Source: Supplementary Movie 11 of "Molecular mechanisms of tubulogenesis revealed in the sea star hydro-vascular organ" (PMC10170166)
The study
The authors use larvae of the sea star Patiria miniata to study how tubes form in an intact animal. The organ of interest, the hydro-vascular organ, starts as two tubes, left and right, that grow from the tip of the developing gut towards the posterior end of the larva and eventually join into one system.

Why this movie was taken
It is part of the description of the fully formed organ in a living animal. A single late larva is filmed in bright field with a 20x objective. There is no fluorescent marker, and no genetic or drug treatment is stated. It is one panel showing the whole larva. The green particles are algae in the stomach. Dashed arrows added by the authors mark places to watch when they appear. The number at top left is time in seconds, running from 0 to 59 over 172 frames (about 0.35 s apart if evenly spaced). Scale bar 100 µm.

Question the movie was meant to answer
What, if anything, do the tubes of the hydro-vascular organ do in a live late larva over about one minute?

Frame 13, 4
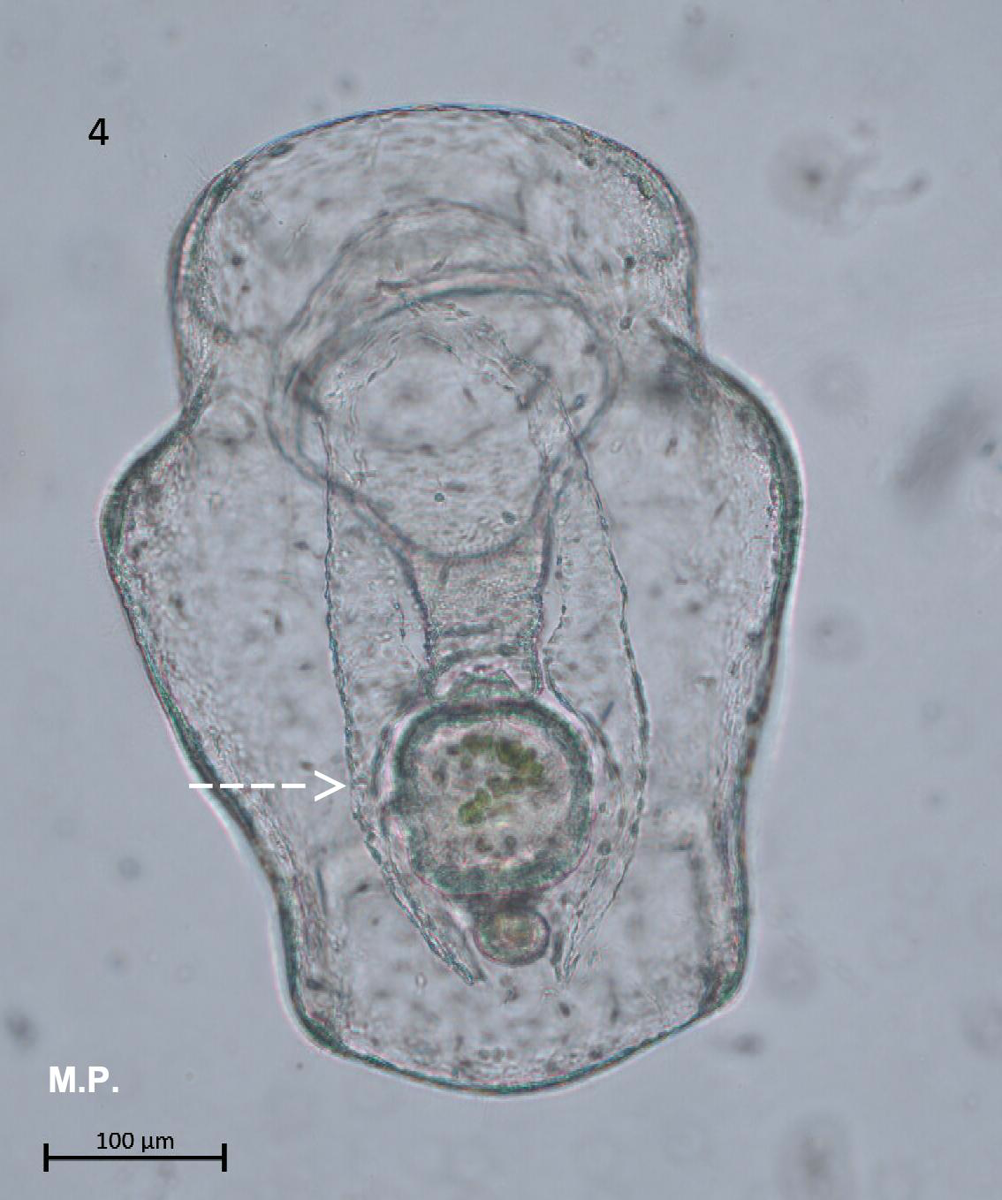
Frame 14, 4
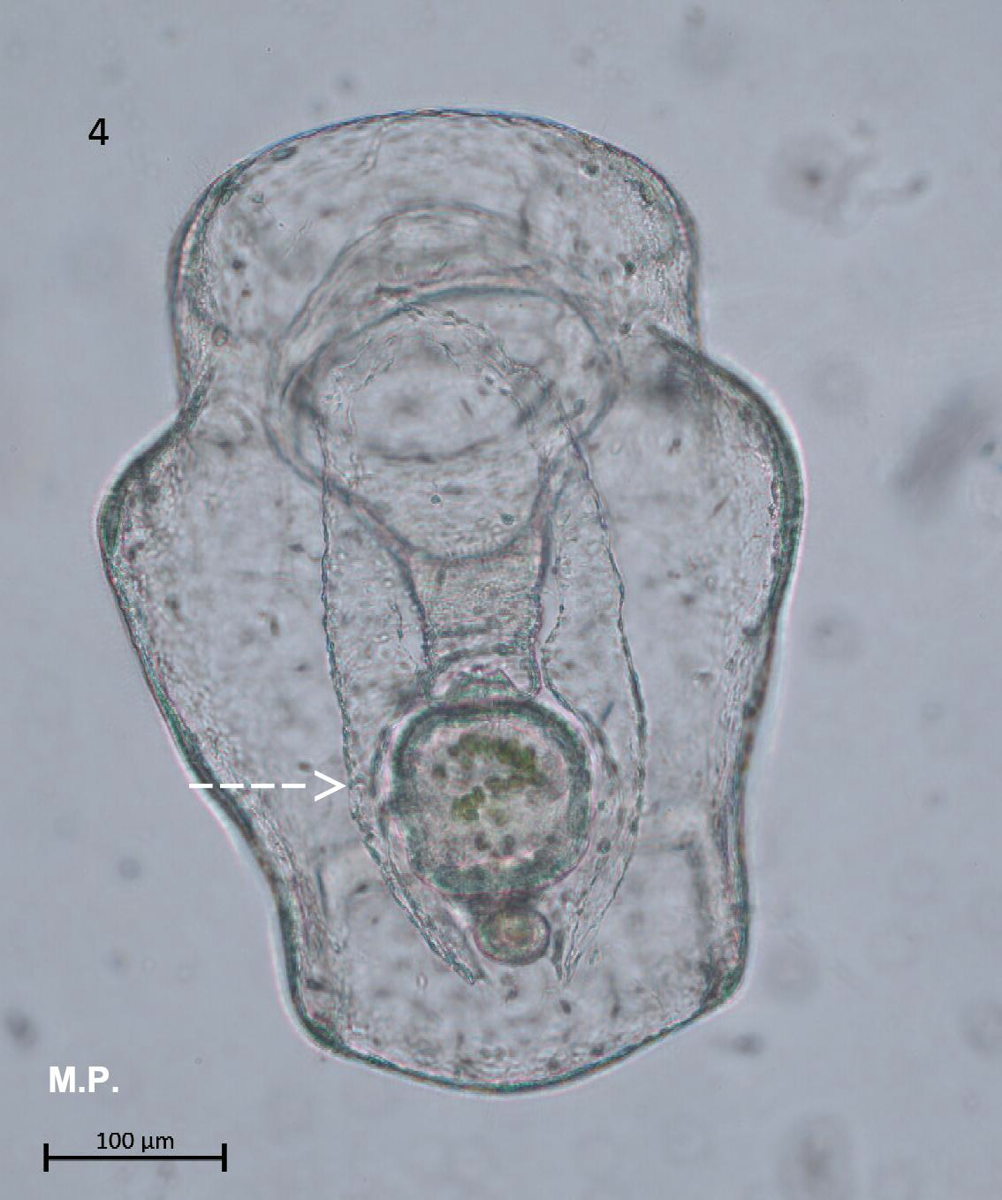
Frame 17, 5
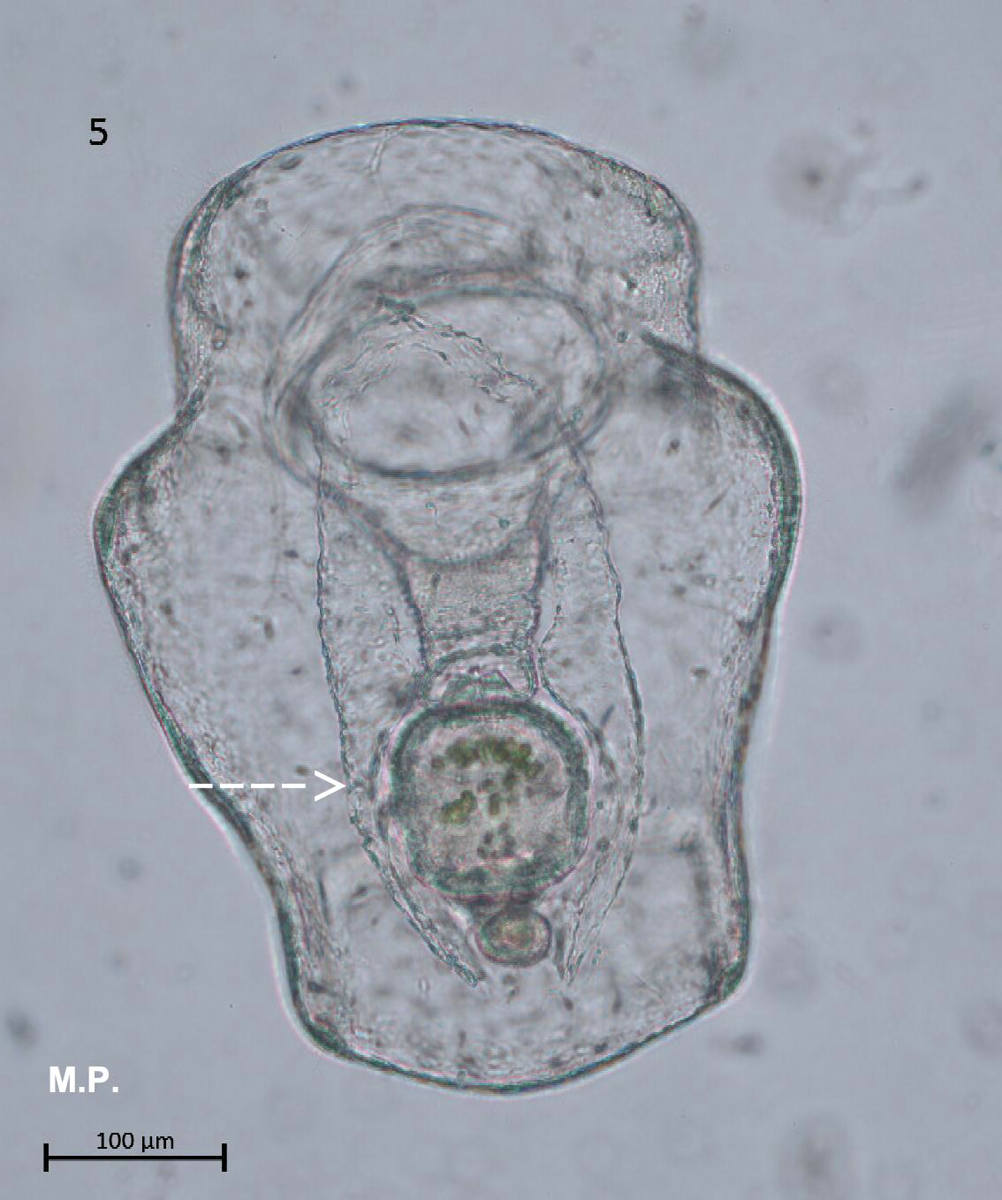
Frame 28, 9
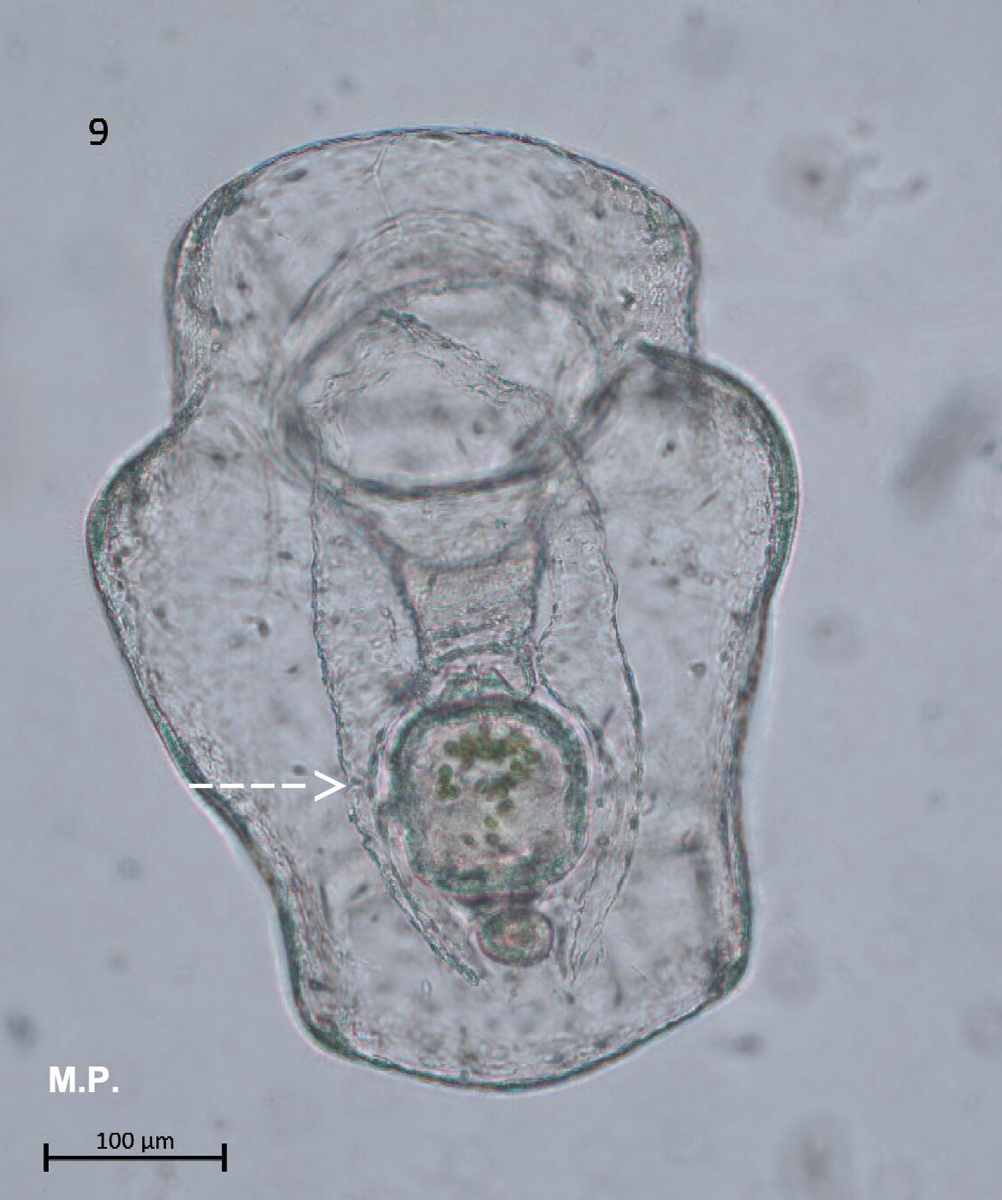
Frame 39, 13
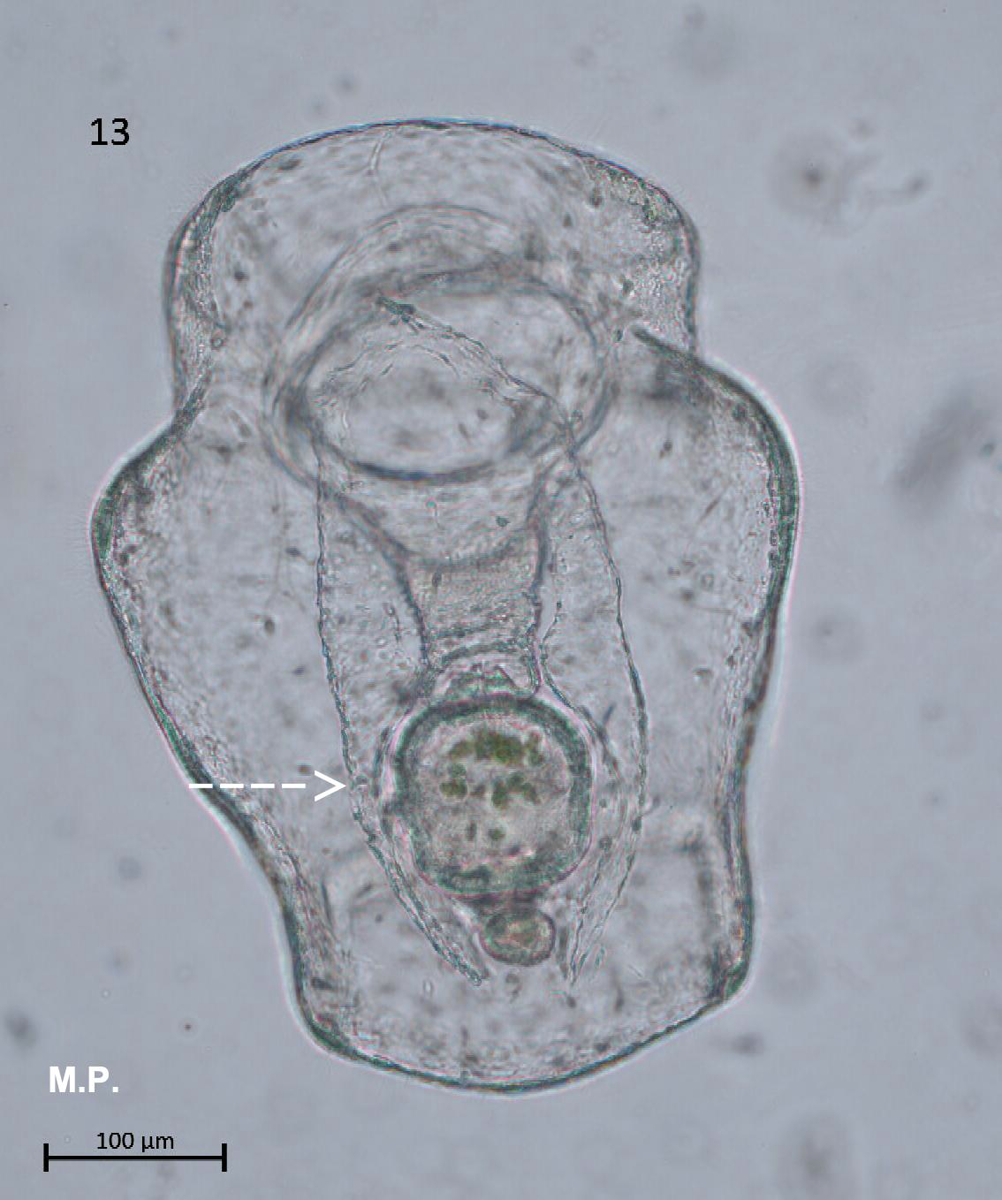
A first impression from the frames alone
Repeated twitches converge on one short stretch of the tube, as if it had a local contractile segment or trigger site. In every clear twitch (about 3.5, 26, 30.5 and 48.5 s) the wall beside the oesophagus slides rearward and the wall beside the stomach slides headward. They converge near the stomach entrance, while the tube tip stays almost still. The tube shortens by about 5% within two seconds and recovers over several seconds, without narrowing its lumen. Contraction of a coelomic tube is the expected subject of the movie. A fixed site of shortening is not described in the background and suggests denser lengthwise muscle or innervation there (inference).

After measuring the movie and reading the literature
Larval tube repeatedly twitches at one fixed stretch
In one live sea star larva, one of two internal fluid tubes shortened in the same stretch of wall, beside the junction of oesophagus and stomach, in four of four twitches examined, while the wall behind it was stretched.

What could not be tested comes first: this is one larva, one minute and one focal plane, no other movie of the paper can repeat it, and brightfield cannot show muscle density, innervation or wall stiffness.

The hydro-vascular tubes of the larva are thin epithelial sacs beside the gut. The paper reports that they carry longitudinal muscle and twitch. The first reader proposed that the twitches converge on one short stretch of one tube. In 4 of 4 named twitches they do. Wall beside the oesophagus slides rearward by about 3-5 px, wall beside the stomach slides headward by 4-6 px, and the tip hardly moves (optical flow). The direction changes at y=670-699, shortening peaks at y=709-738 at 6-10%, and wall behind is stretched by 5-7%. Quiet frames 123-126 give almost nothing, though frames just before the first twitch drift by up to 2.6% strain. Two further overlapping shortenings place the peak lower, at y=768-778.

Several details narrow the claim. The whole tracked tube shortens only 1-2.6%, because its rear lengthens. The half-maximum stretch ranges from 28 to 83 um, inside a zone of about 150 um. At 30.5 s the front bend moves strongly too, so the site is recurring but not unique. The other tube is not silent: it shortens slowly at 26-32 s.

Drag by neighbours is a poor explanation in the two twitches tested: the wall moved 3-4 px, tissue just outside under 1 px and the oesophagus 0.2 px. The first twitch is less well isolated, with 1-2 px movement farther out. Synthetic contractions put into the frames were recovered; the one real twitch compared is more peaked than uniform contraction and broader than an 80-px focus.

The best reading, an inference, is that the known longitudinal muscle shortens most here. Uniform muscle on softer wall would look the same. Fig. 7h shows myosin transcript in a discrete patch, but the text says fibres later run the whole length. A trigger site is not supported: no starting point is resolved at 0.35 s.

The authors' arrows already mark this tube near the stretch at two times, so the twitching and approximate place are in the source. New are the measured recurring position and the rear stretch. Eight literature searches found no closer report (a ninth, a check, returned the source itself), but older morphology is largely outside this index. It is a modest refinement of a published observation.

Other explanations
1. Uniform muscle with softer or less tethered wall in this region: fits the displacement and strain equally well and cannot be excluded; about 20-25%.

2. Fixed anchor (mesentery or hydropore canal) at y about 690: explains a still point but not concentrated shortening with stretch behind. Fig. 7m-n place the left hydropore canal near the oesophagus-stomach junction, but the marked tube's side and the canal could not be identified in this movie. About 5-10%, perhaps as a contributor.

3. Passive drag by gut or body wall: disfavoured in the 2 twitches tested (75, 139); at 88 the gut is quiet but surrounding tissue was not profiled. It contributes at frames 13-16 and 25-27, and may contribute to the first twitch.

4. Focus or tracking artefact: disfavoured by agreement of two methods, the quiet control and the synthetic test. No repeated frames.

5. Out-of-plane bending seen as shortening: not excluded in a single plane. The same signed pattern at a changed focus (75 versus 139) makes it less likely.

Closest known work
Nearest: PMC10170166 (source; opened by passages). Same movie, longitudinal-muscle twitching, arrows near the site. Left as new: the measurement, the recurring position in 4 of 4 twitches, and the stretch behind it.

PMC8427176 (opened by passages): Asterias rubens bipinnaria; MHC in oesophageal and aboral muscles, oesophageal peristalsis. The passages found describe no coelomic-tube twitch.

PMC5130983 (opened by passages): neuropeptide genes in A. rubens larvae; no coelom contraction in the passages found.

PMC6417731 (opened; my words did not match): by its abstract, arm muscles in Pisaster brachiolaria.

PMC4175510 (abstract only): sea urchin circumoesophageal muscle, a different muscle.

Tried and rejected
Trigger point or travelling wave: frame-by-frame strain shows no resolved start or spread. One unique site: contradicted by the front-bend movement at 30.5 s. Silent right tube: contradicted by its slow shortening at 26-32 s; its jump at 9-12 s is judged a tracking failure. An isolated -5.0 px reading outside the wall at y=780, x=280 in the last event is probably the author arrow appearing, and is not used. Cross-movie repeat: no usable movie. Strong oesophageal contractions (frames 61-67, 98-111) were not tracked. The animal's side of the marked tube could not be settled.

